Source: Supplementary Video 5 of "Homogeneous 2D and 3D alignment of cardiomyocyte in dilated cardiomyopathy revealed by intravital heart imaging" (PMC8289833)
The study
The authors image how heart muscle cells are arranged in living control mice and in a mouse model of dilated cardiomyopathy. In a separate culture experiment, they grow neonatal rat cardiomyocytes on substrates that impose different cell arrangements and measure how the cells beat.

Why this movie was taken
It belongs to the culture experiment. Cardiomyocytes from newborn (day 0) Wistar rats were seeded on a gelatine-coated substrate of randomly oriented nanofibres and cultured for 7 days. A companion movie (Movie 4) shows cells on linearly aligned nanofibres. The cells beat spontaneously, with no stain or fluorescent marker; this is a greyscale bright-field view. It is a single panel, a 256 × 256 pixel region of interest, recorded with a Sony cell motion analyser through a 10× objective at 37 °C and 5% CO2. Recording was at 150 frames/s, for 10 s according to the methods; how playback speed relates to real time is not stated. No clock or scale bar is visible in the supplied frames.

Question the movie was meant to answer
How do cardiomyocytes on randomly oriented fibres move as they beat, in what directions, how fast and how far, compared with cells on aligned fibres?

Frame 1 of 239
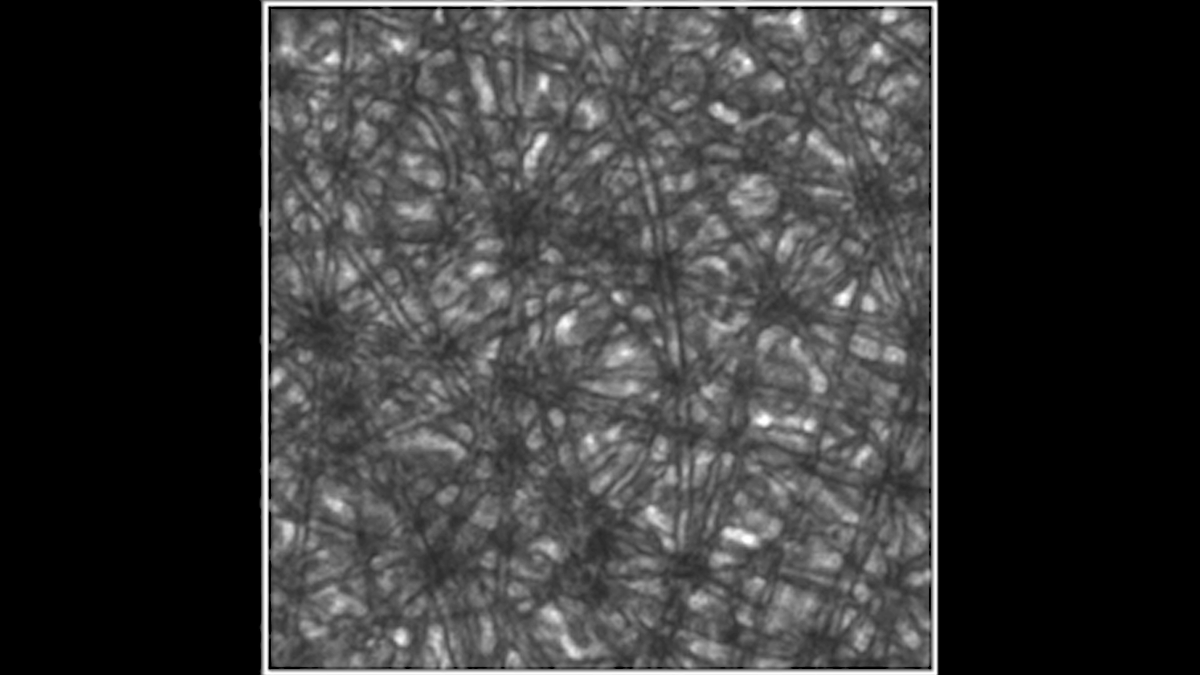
This is a week-old sheet of newborn rat heart muscle cells growing on a mat of randomly oriented nanofibres. Each cardiomyocyte contains myofibrils that shorten along their own axis when calcium released from the sarcoplasmic reticulum lets myosin pull on actin. Neonatal cells can depolarise without a pacemaker, and in culture they generally couple through gap junctions, so one action potential can make a whole patch beat together. Cells also tend to stretch out and lay down myofibrils along the fibres they grip. The mat therefore sets the direction of pull, and the experiment asks whether disordered geometry alone changes the direction, speed and distance of beating motion.

Here the substrate offers no common axis: straight and curved strands run at many angles and converge on dark nodes, with rounded, bright structures filling the spaces between. Without a stain, refraction makes the contrast, so I can't reliably separate cell borders from fibres; the bright bodies are probably parts of cells, and the nodes may be fibre crossings, anchored cell material or both. If myofibrils follow these strands, neighbours should pull in different directions and partly oppose each other. One still cannot show whether the cells are contracting or relaxed, so this frame serves as the positional reference for later motion.

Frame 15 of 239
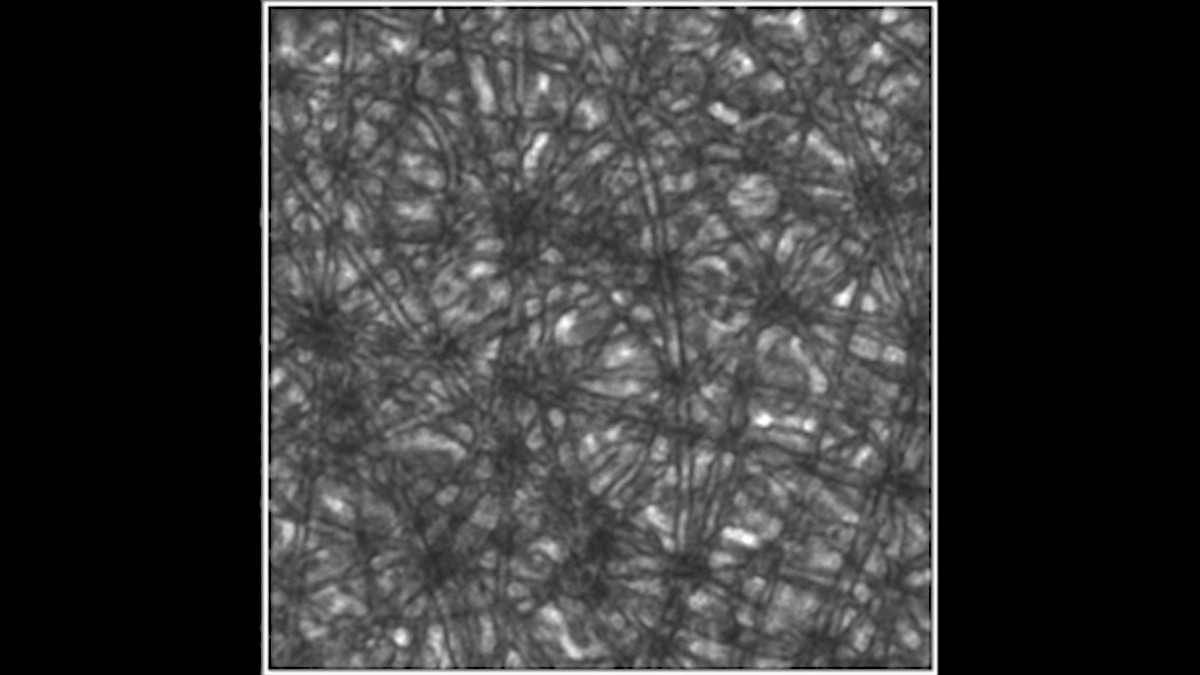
The sheet is mechanically quiet over this stretch, most likely resting between beats. The strands, dark nodes and bright bodies all keep their positions, and even where the picture changes most, the differences are no larger than frame-to-frame flicker.

In a resting cardiomyocyte, the SERCA pump and the sodium-calcium exchanger keep cytosolic calcium low, so tropomyosin blocks most myosin binding and the myofibrils bear little active tension. A held contraction would also look still, but a twitch normally starts to relax soon after its peak, so rest is the better guess. Another possibility is that cells pulling at different angles cancel each other's movement, and stillness alone cannot rule that out. Each picture is shown twice, so these 15 frames hold only about seven steps: 0.05 s if every camera frame was kept, short enough to fall within a normal pause. If this is rest, the first frame is a sound relaxed reference for the next beat.

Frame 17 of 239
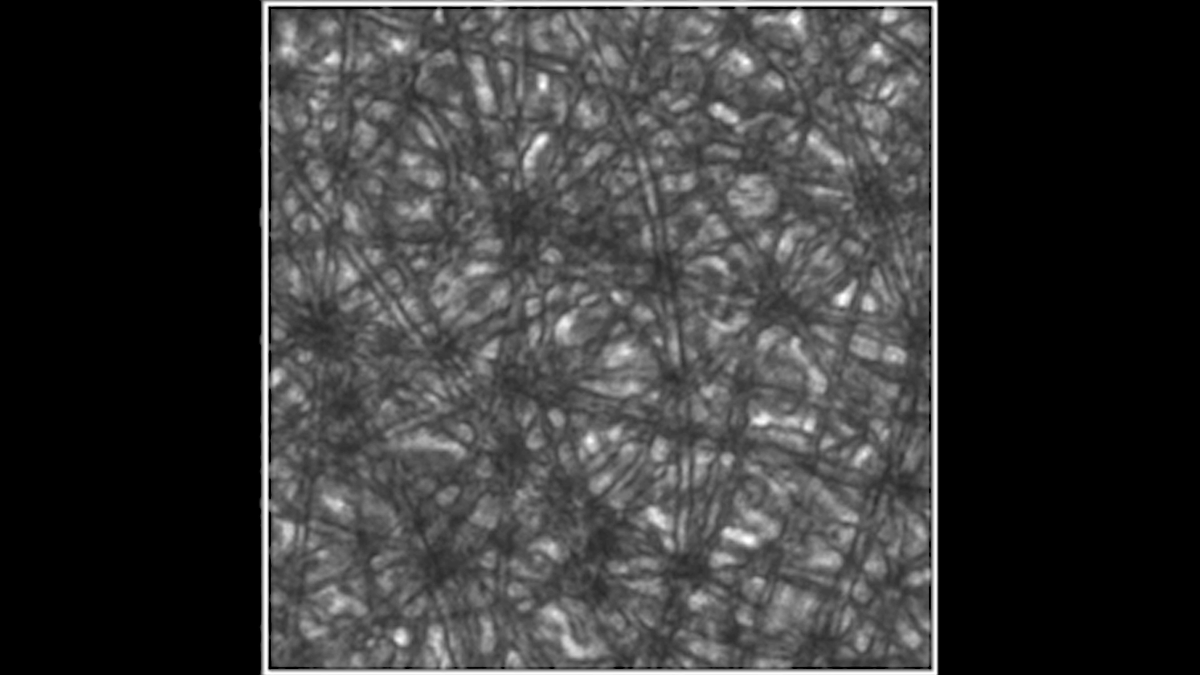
The whole sheet begins a beat, with the cells around the dark node in its upper left part deforming most. There, a rounded bright body above the node dims and changes shape, a rod-like body beside it lengthens, and the inner texture of a large oval body below is redrawn. The lower right cells deform too, and change by several times the flicker; only a patch at the right edge of the sheet barely moves.

Calcium has probably just been released in these cells, letting cross-bridges shorten the myofibrils. That upper left and lower right cells move within the same step fits cells coupled by gap junctions and fired by one action potential, although coupling isn't measured here. A cell that shortens also thickens and bends light differently, so reshaping without much travel fits cells held on several sides. The long strands barely shift, suggesting a stiff or opposed network.

This onset supports the earlier reading of rest. The interval is a single new picture, 7 ms if every camera frame was kept, but about 84 ms if these 239 frames span the full 10 s, so contraction speed is uncertain.

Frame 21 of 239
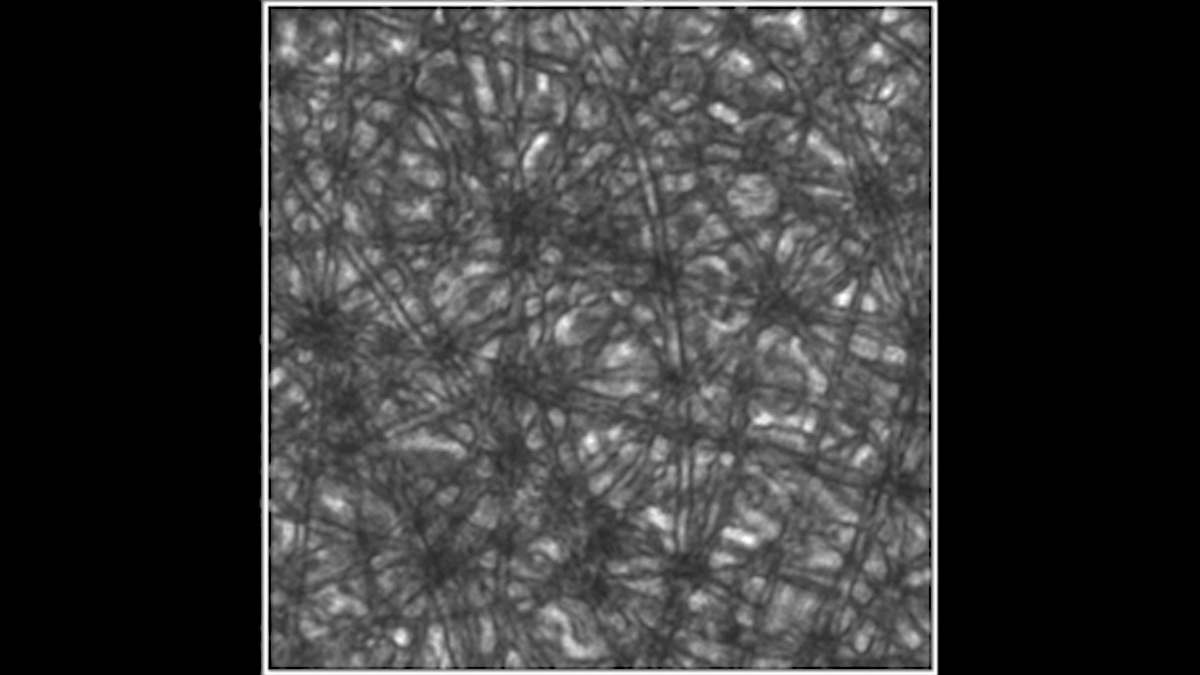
The cells finish contracting and then hold their shortened shape. The deformation grows a little further over the first half of the interval, by about a third, and then stops. The rod-like body above the upper left node, the large oval body below it and the bodies in the lower right all reach their new shapes together and keep them, while the nodes stay in place.

This plateau is probably the peak of the beat, where cross-bridge force is balanced by stretched neighbours and fibres before calcium falls enough for relaxation. Because nearly the whole sheet plateaus together, the cells are probably under a common command rather than twitching one by one. The interval is about 13 ms at the full camera rate, or about 170 ms if the movie spans 10 s; either could fit the rounded top of a twitch. The first change could in principle have been a relaxation out of a contracted state, so which way the cells move next will show whether the first frame was the relaxed shape.

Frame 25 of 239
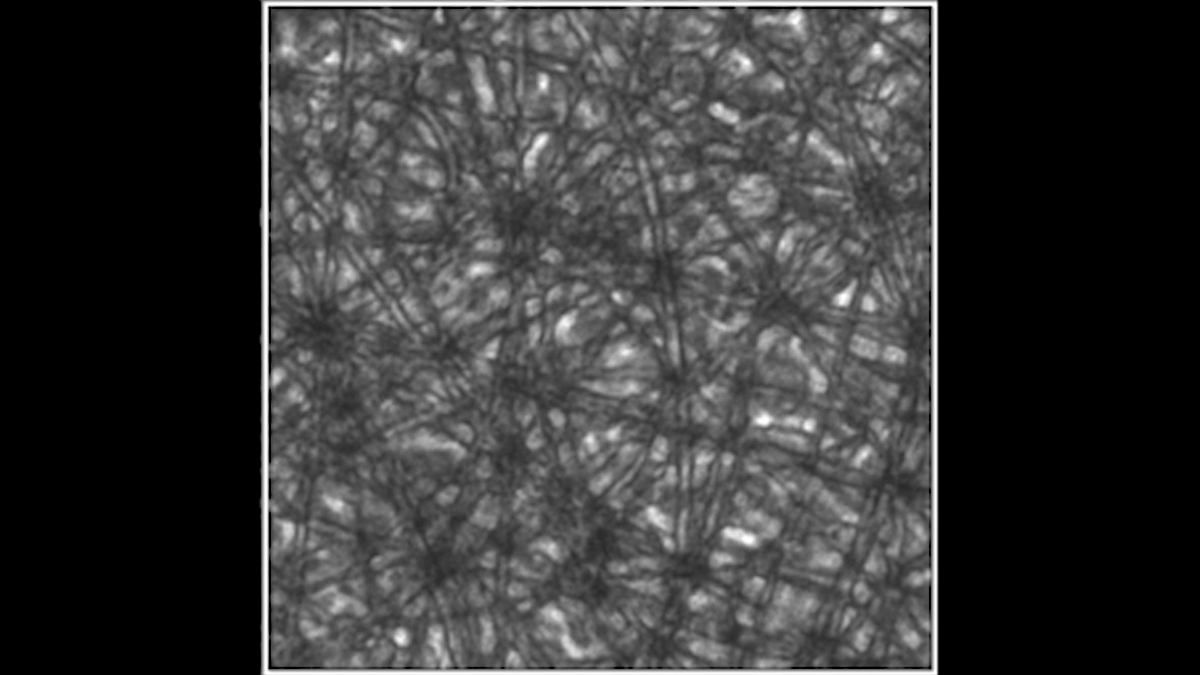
The whole sheet relaxes, moving back toward the shape it had before the beat. Letting go has begun by the middle of the interval, when about a quarter of the deformation is lost, and by its end roughly two-thirds is gone. Around the upper left node, the streaks inside the large oval body break into separate bright and dark patches, the star-shaped bright patch flattens into a band, and the curved strand above it becomes more continuous. The lower right cells recover over the same steps, slightly ahead of the cells along the upper edge, while the nodes barely travel.

Because the movement reverses the earlier one, the first change was a contraction and frame 1 shows the relaxed shape. Calcium is probably being taken back by SERCA and exported by the sodium-calcium exchanger, so cross-bridges detach and the stretched fibres and neighbours pull the cells back. Falling away is slower than the upstroke, as expected when relaxation has to wait for calcium to be cleared.

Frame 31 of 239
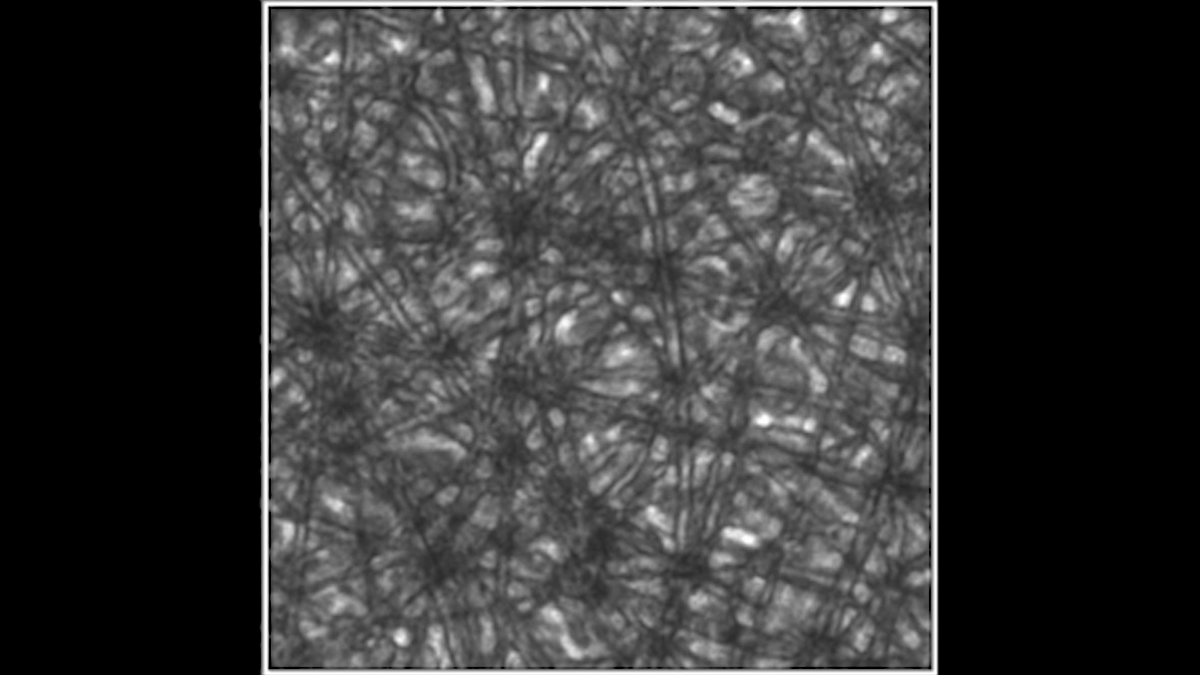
The cells complete their relaxation and settle back into the shape they held before the beat. The remaining third of the deformation decays quickly at first and then tapers. In the large oval body below the upper left node, the separate patches join into smoother streaks around a dark spot, and the elongated body up and to the right of the node regains its brighter upper end. By the end of the interval less than a tenth of the deformation is left anywhere in the sheet that can be seen, including the lower right; the nodes and long strands keep their places.

A fast change that tapers into stillness suits late relaxation, as calcium returns to the sarcoplasmic reticulum, cross-bridges detach and the elastic pull of stretched attachments weakens with the stretch. The return to the starting shape shows that the beat left little lasting shortening. The interval is 20 ms at the full camera rate, or about 250 ms if the movie spans 10 s.

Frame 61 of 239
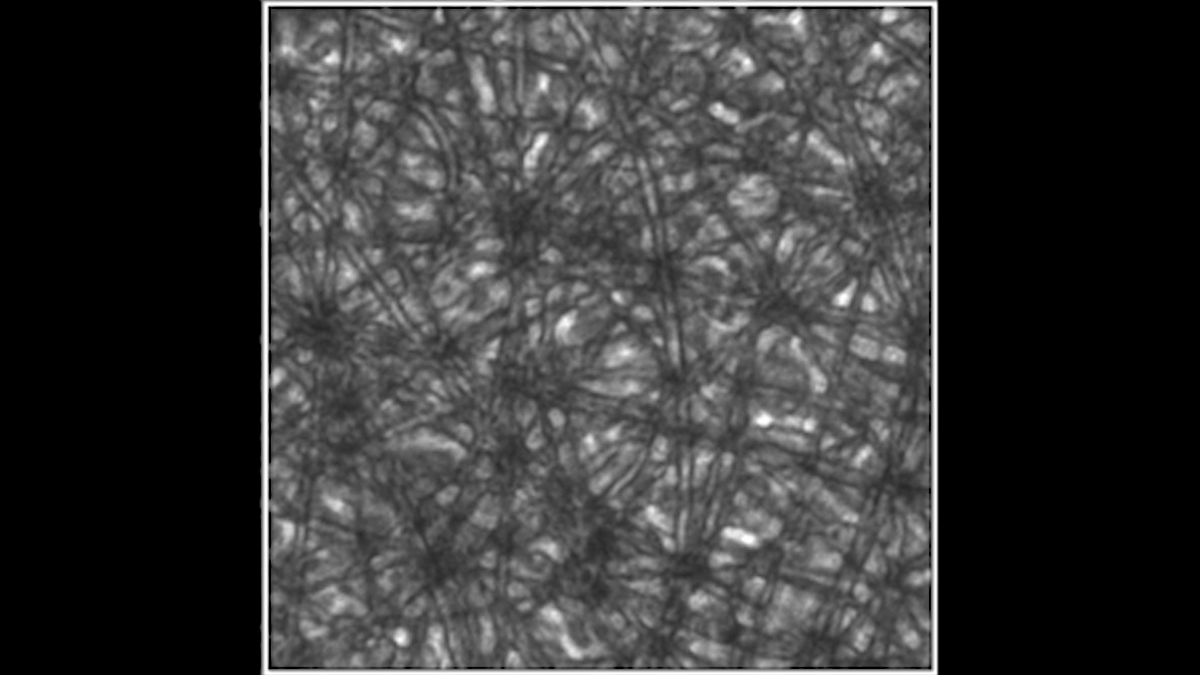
The cells are resting: the shape they returned to after the beat holds through this whole interval. Around the upper left node, the large oval body keeps its streaks and dark spot, and the rod-like body and curved strand keep their outlines. The rest of the sheet, including the lower right, is equally still, apart from a last trace of relaxation that fades early.

The stillness lasts longer than the twitch itself, about 0.1 s at the full camera rate or 1.3 s if the movie spans 10 s. This is diastole: the steady shape is the same as the one before the beat, within a few per cent of the twitch movement. SERCA and the sodium-calcium exchanger are probably holding calcium low while the cells wait for spontaneous depolarisation or a signal from coupled neighbours. Frame 1 and this shape can therefore serve as one relaxed reference.

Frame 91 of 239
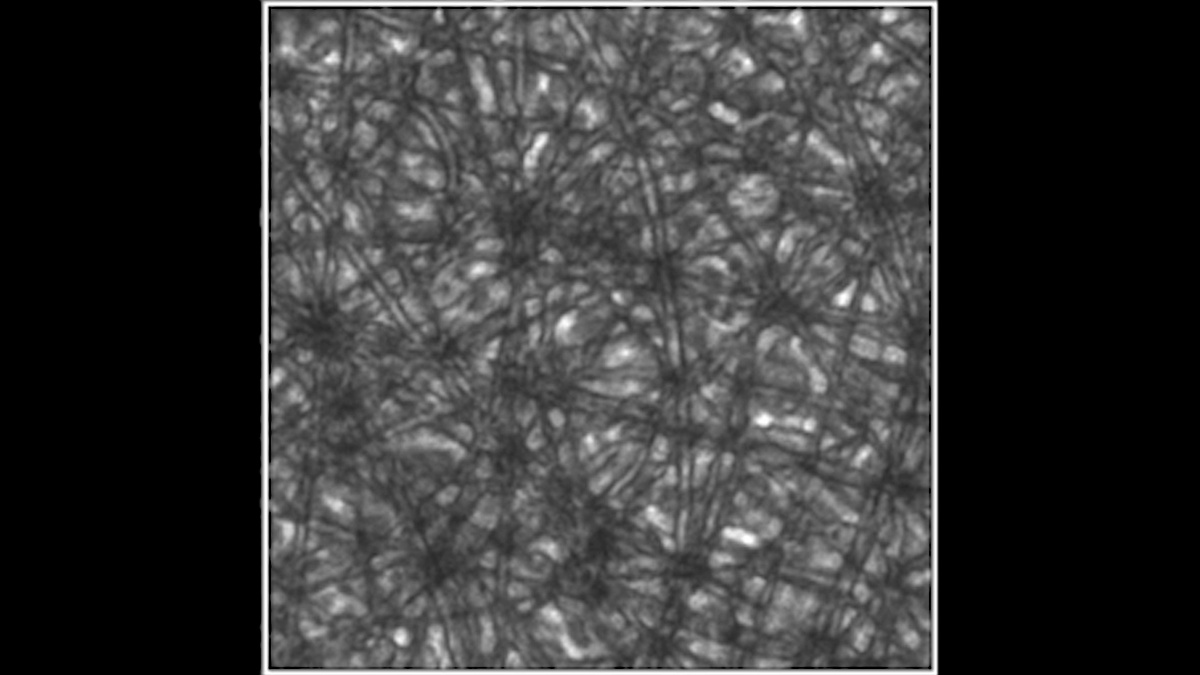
The cells are still resting, and the pause has now lasted about 60 frames since the last movement ended. The bodies and strands around the upper left node keep the shape they settled into, and even the rounded, streaked body and the dark node below it in the upper right differ by no more than flicker.

The pause is nearly four times as long as the preceding twitch. It lasts about 0.2 s at the full camera rate, or 2.5 s if the movie spans 10 s; either fits diastole in spontaneously beating cultures. Calcium is probably low and the membrane near its resting potential, perhaps drifting slowly toward threshold in whichever cells pace the patch. No cell fires visibly on its own, which fits a coupled, quiet sheet but does not prove coupling.

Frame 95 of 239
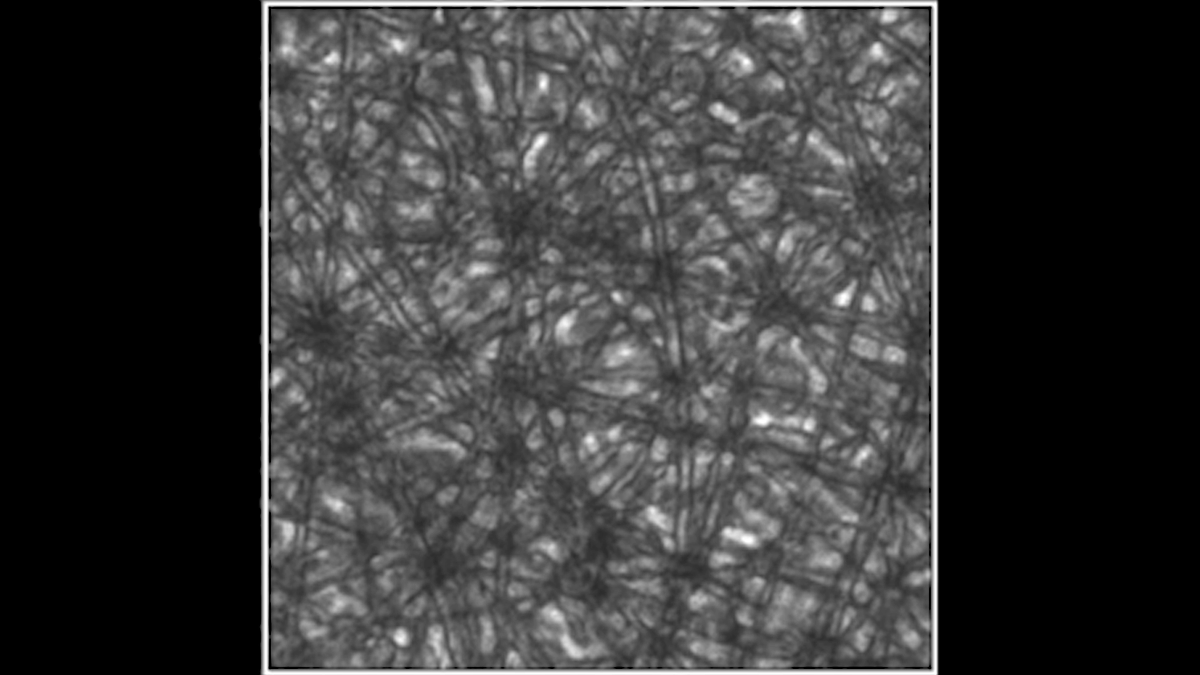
The resting cells fire again, and this beat repeats the first one. The sheet is still up to frame 93, then by frame 95 cells across it change shape together. Around the upper left node, the rod-like body lengthens, the bright patch to its left begins turning from a band into a star, and the streaks and dark spot in the large oval body below blur into broader patches. The lower right cells are contracting in the same picture, while the nodes and long strands barely travel.

The moving structures and their directions match the first upstroke, so the same myofibrils are probably pulling on the same attachments. Spontaneous depolarisation, or current from a neighbour, has probably triggered calcium release again. With one picture per step, any wave crossing this small field is too fast to follow by eye.

Onsets are about 78 frames apart. At the full camera rate that is 0.26 s, or roughly 230 beats per minute; if the movie spans 10 s it is 3.3 s, or 18 per minute.

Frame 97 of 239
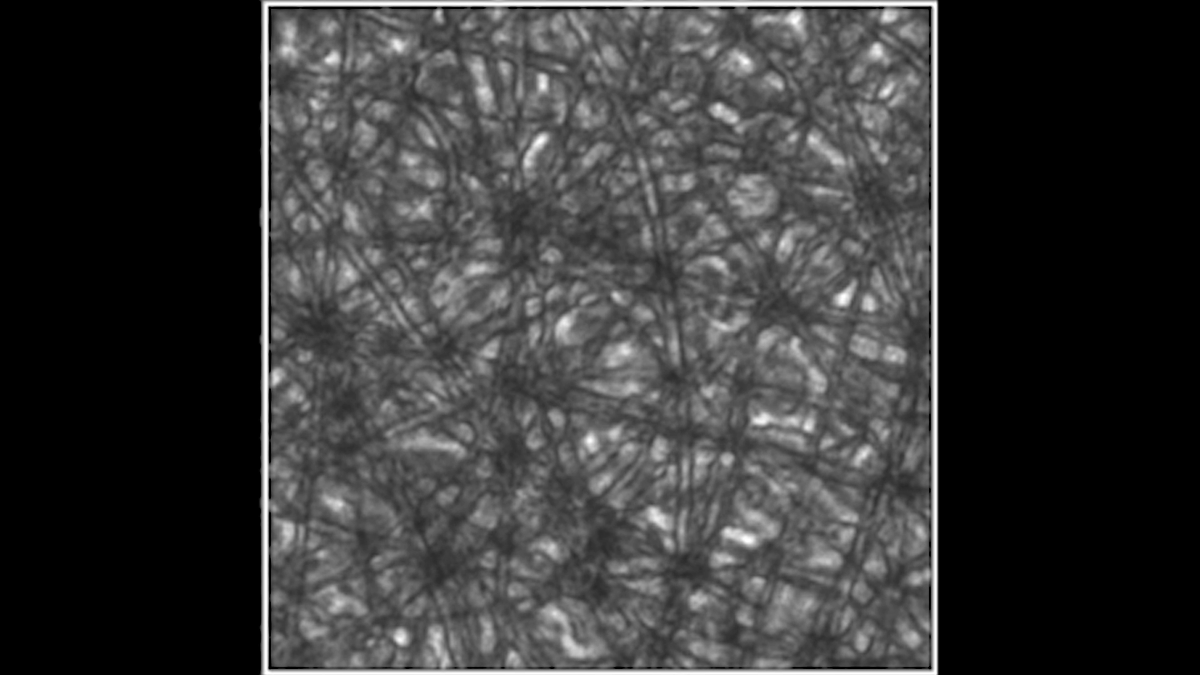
The cells across the sheet are still contracting, so the upstroke of this beat runs on past its onset and more than doubles the deformation. Around the upper left node, the rounded bright body up and to the right now dims and loses its compact shape, as it did at the start of the first beat, and the bright patch to the left sharpens into a clearer star. The elongated body right of the node loses its brighter upper end and becomes a more even band, the opposite of what it did when the first beat ended. The lower right cells pull in step, and the nodes and long strands stay anchored.

Calcium is probably still high, with cross-bridges adding force against attachments on several sides, so the cells deform more than they travel.

The shape change has lasted up to four frames, about 13 ms at the full camera rate or 170 ms if the movie spans 10 s.

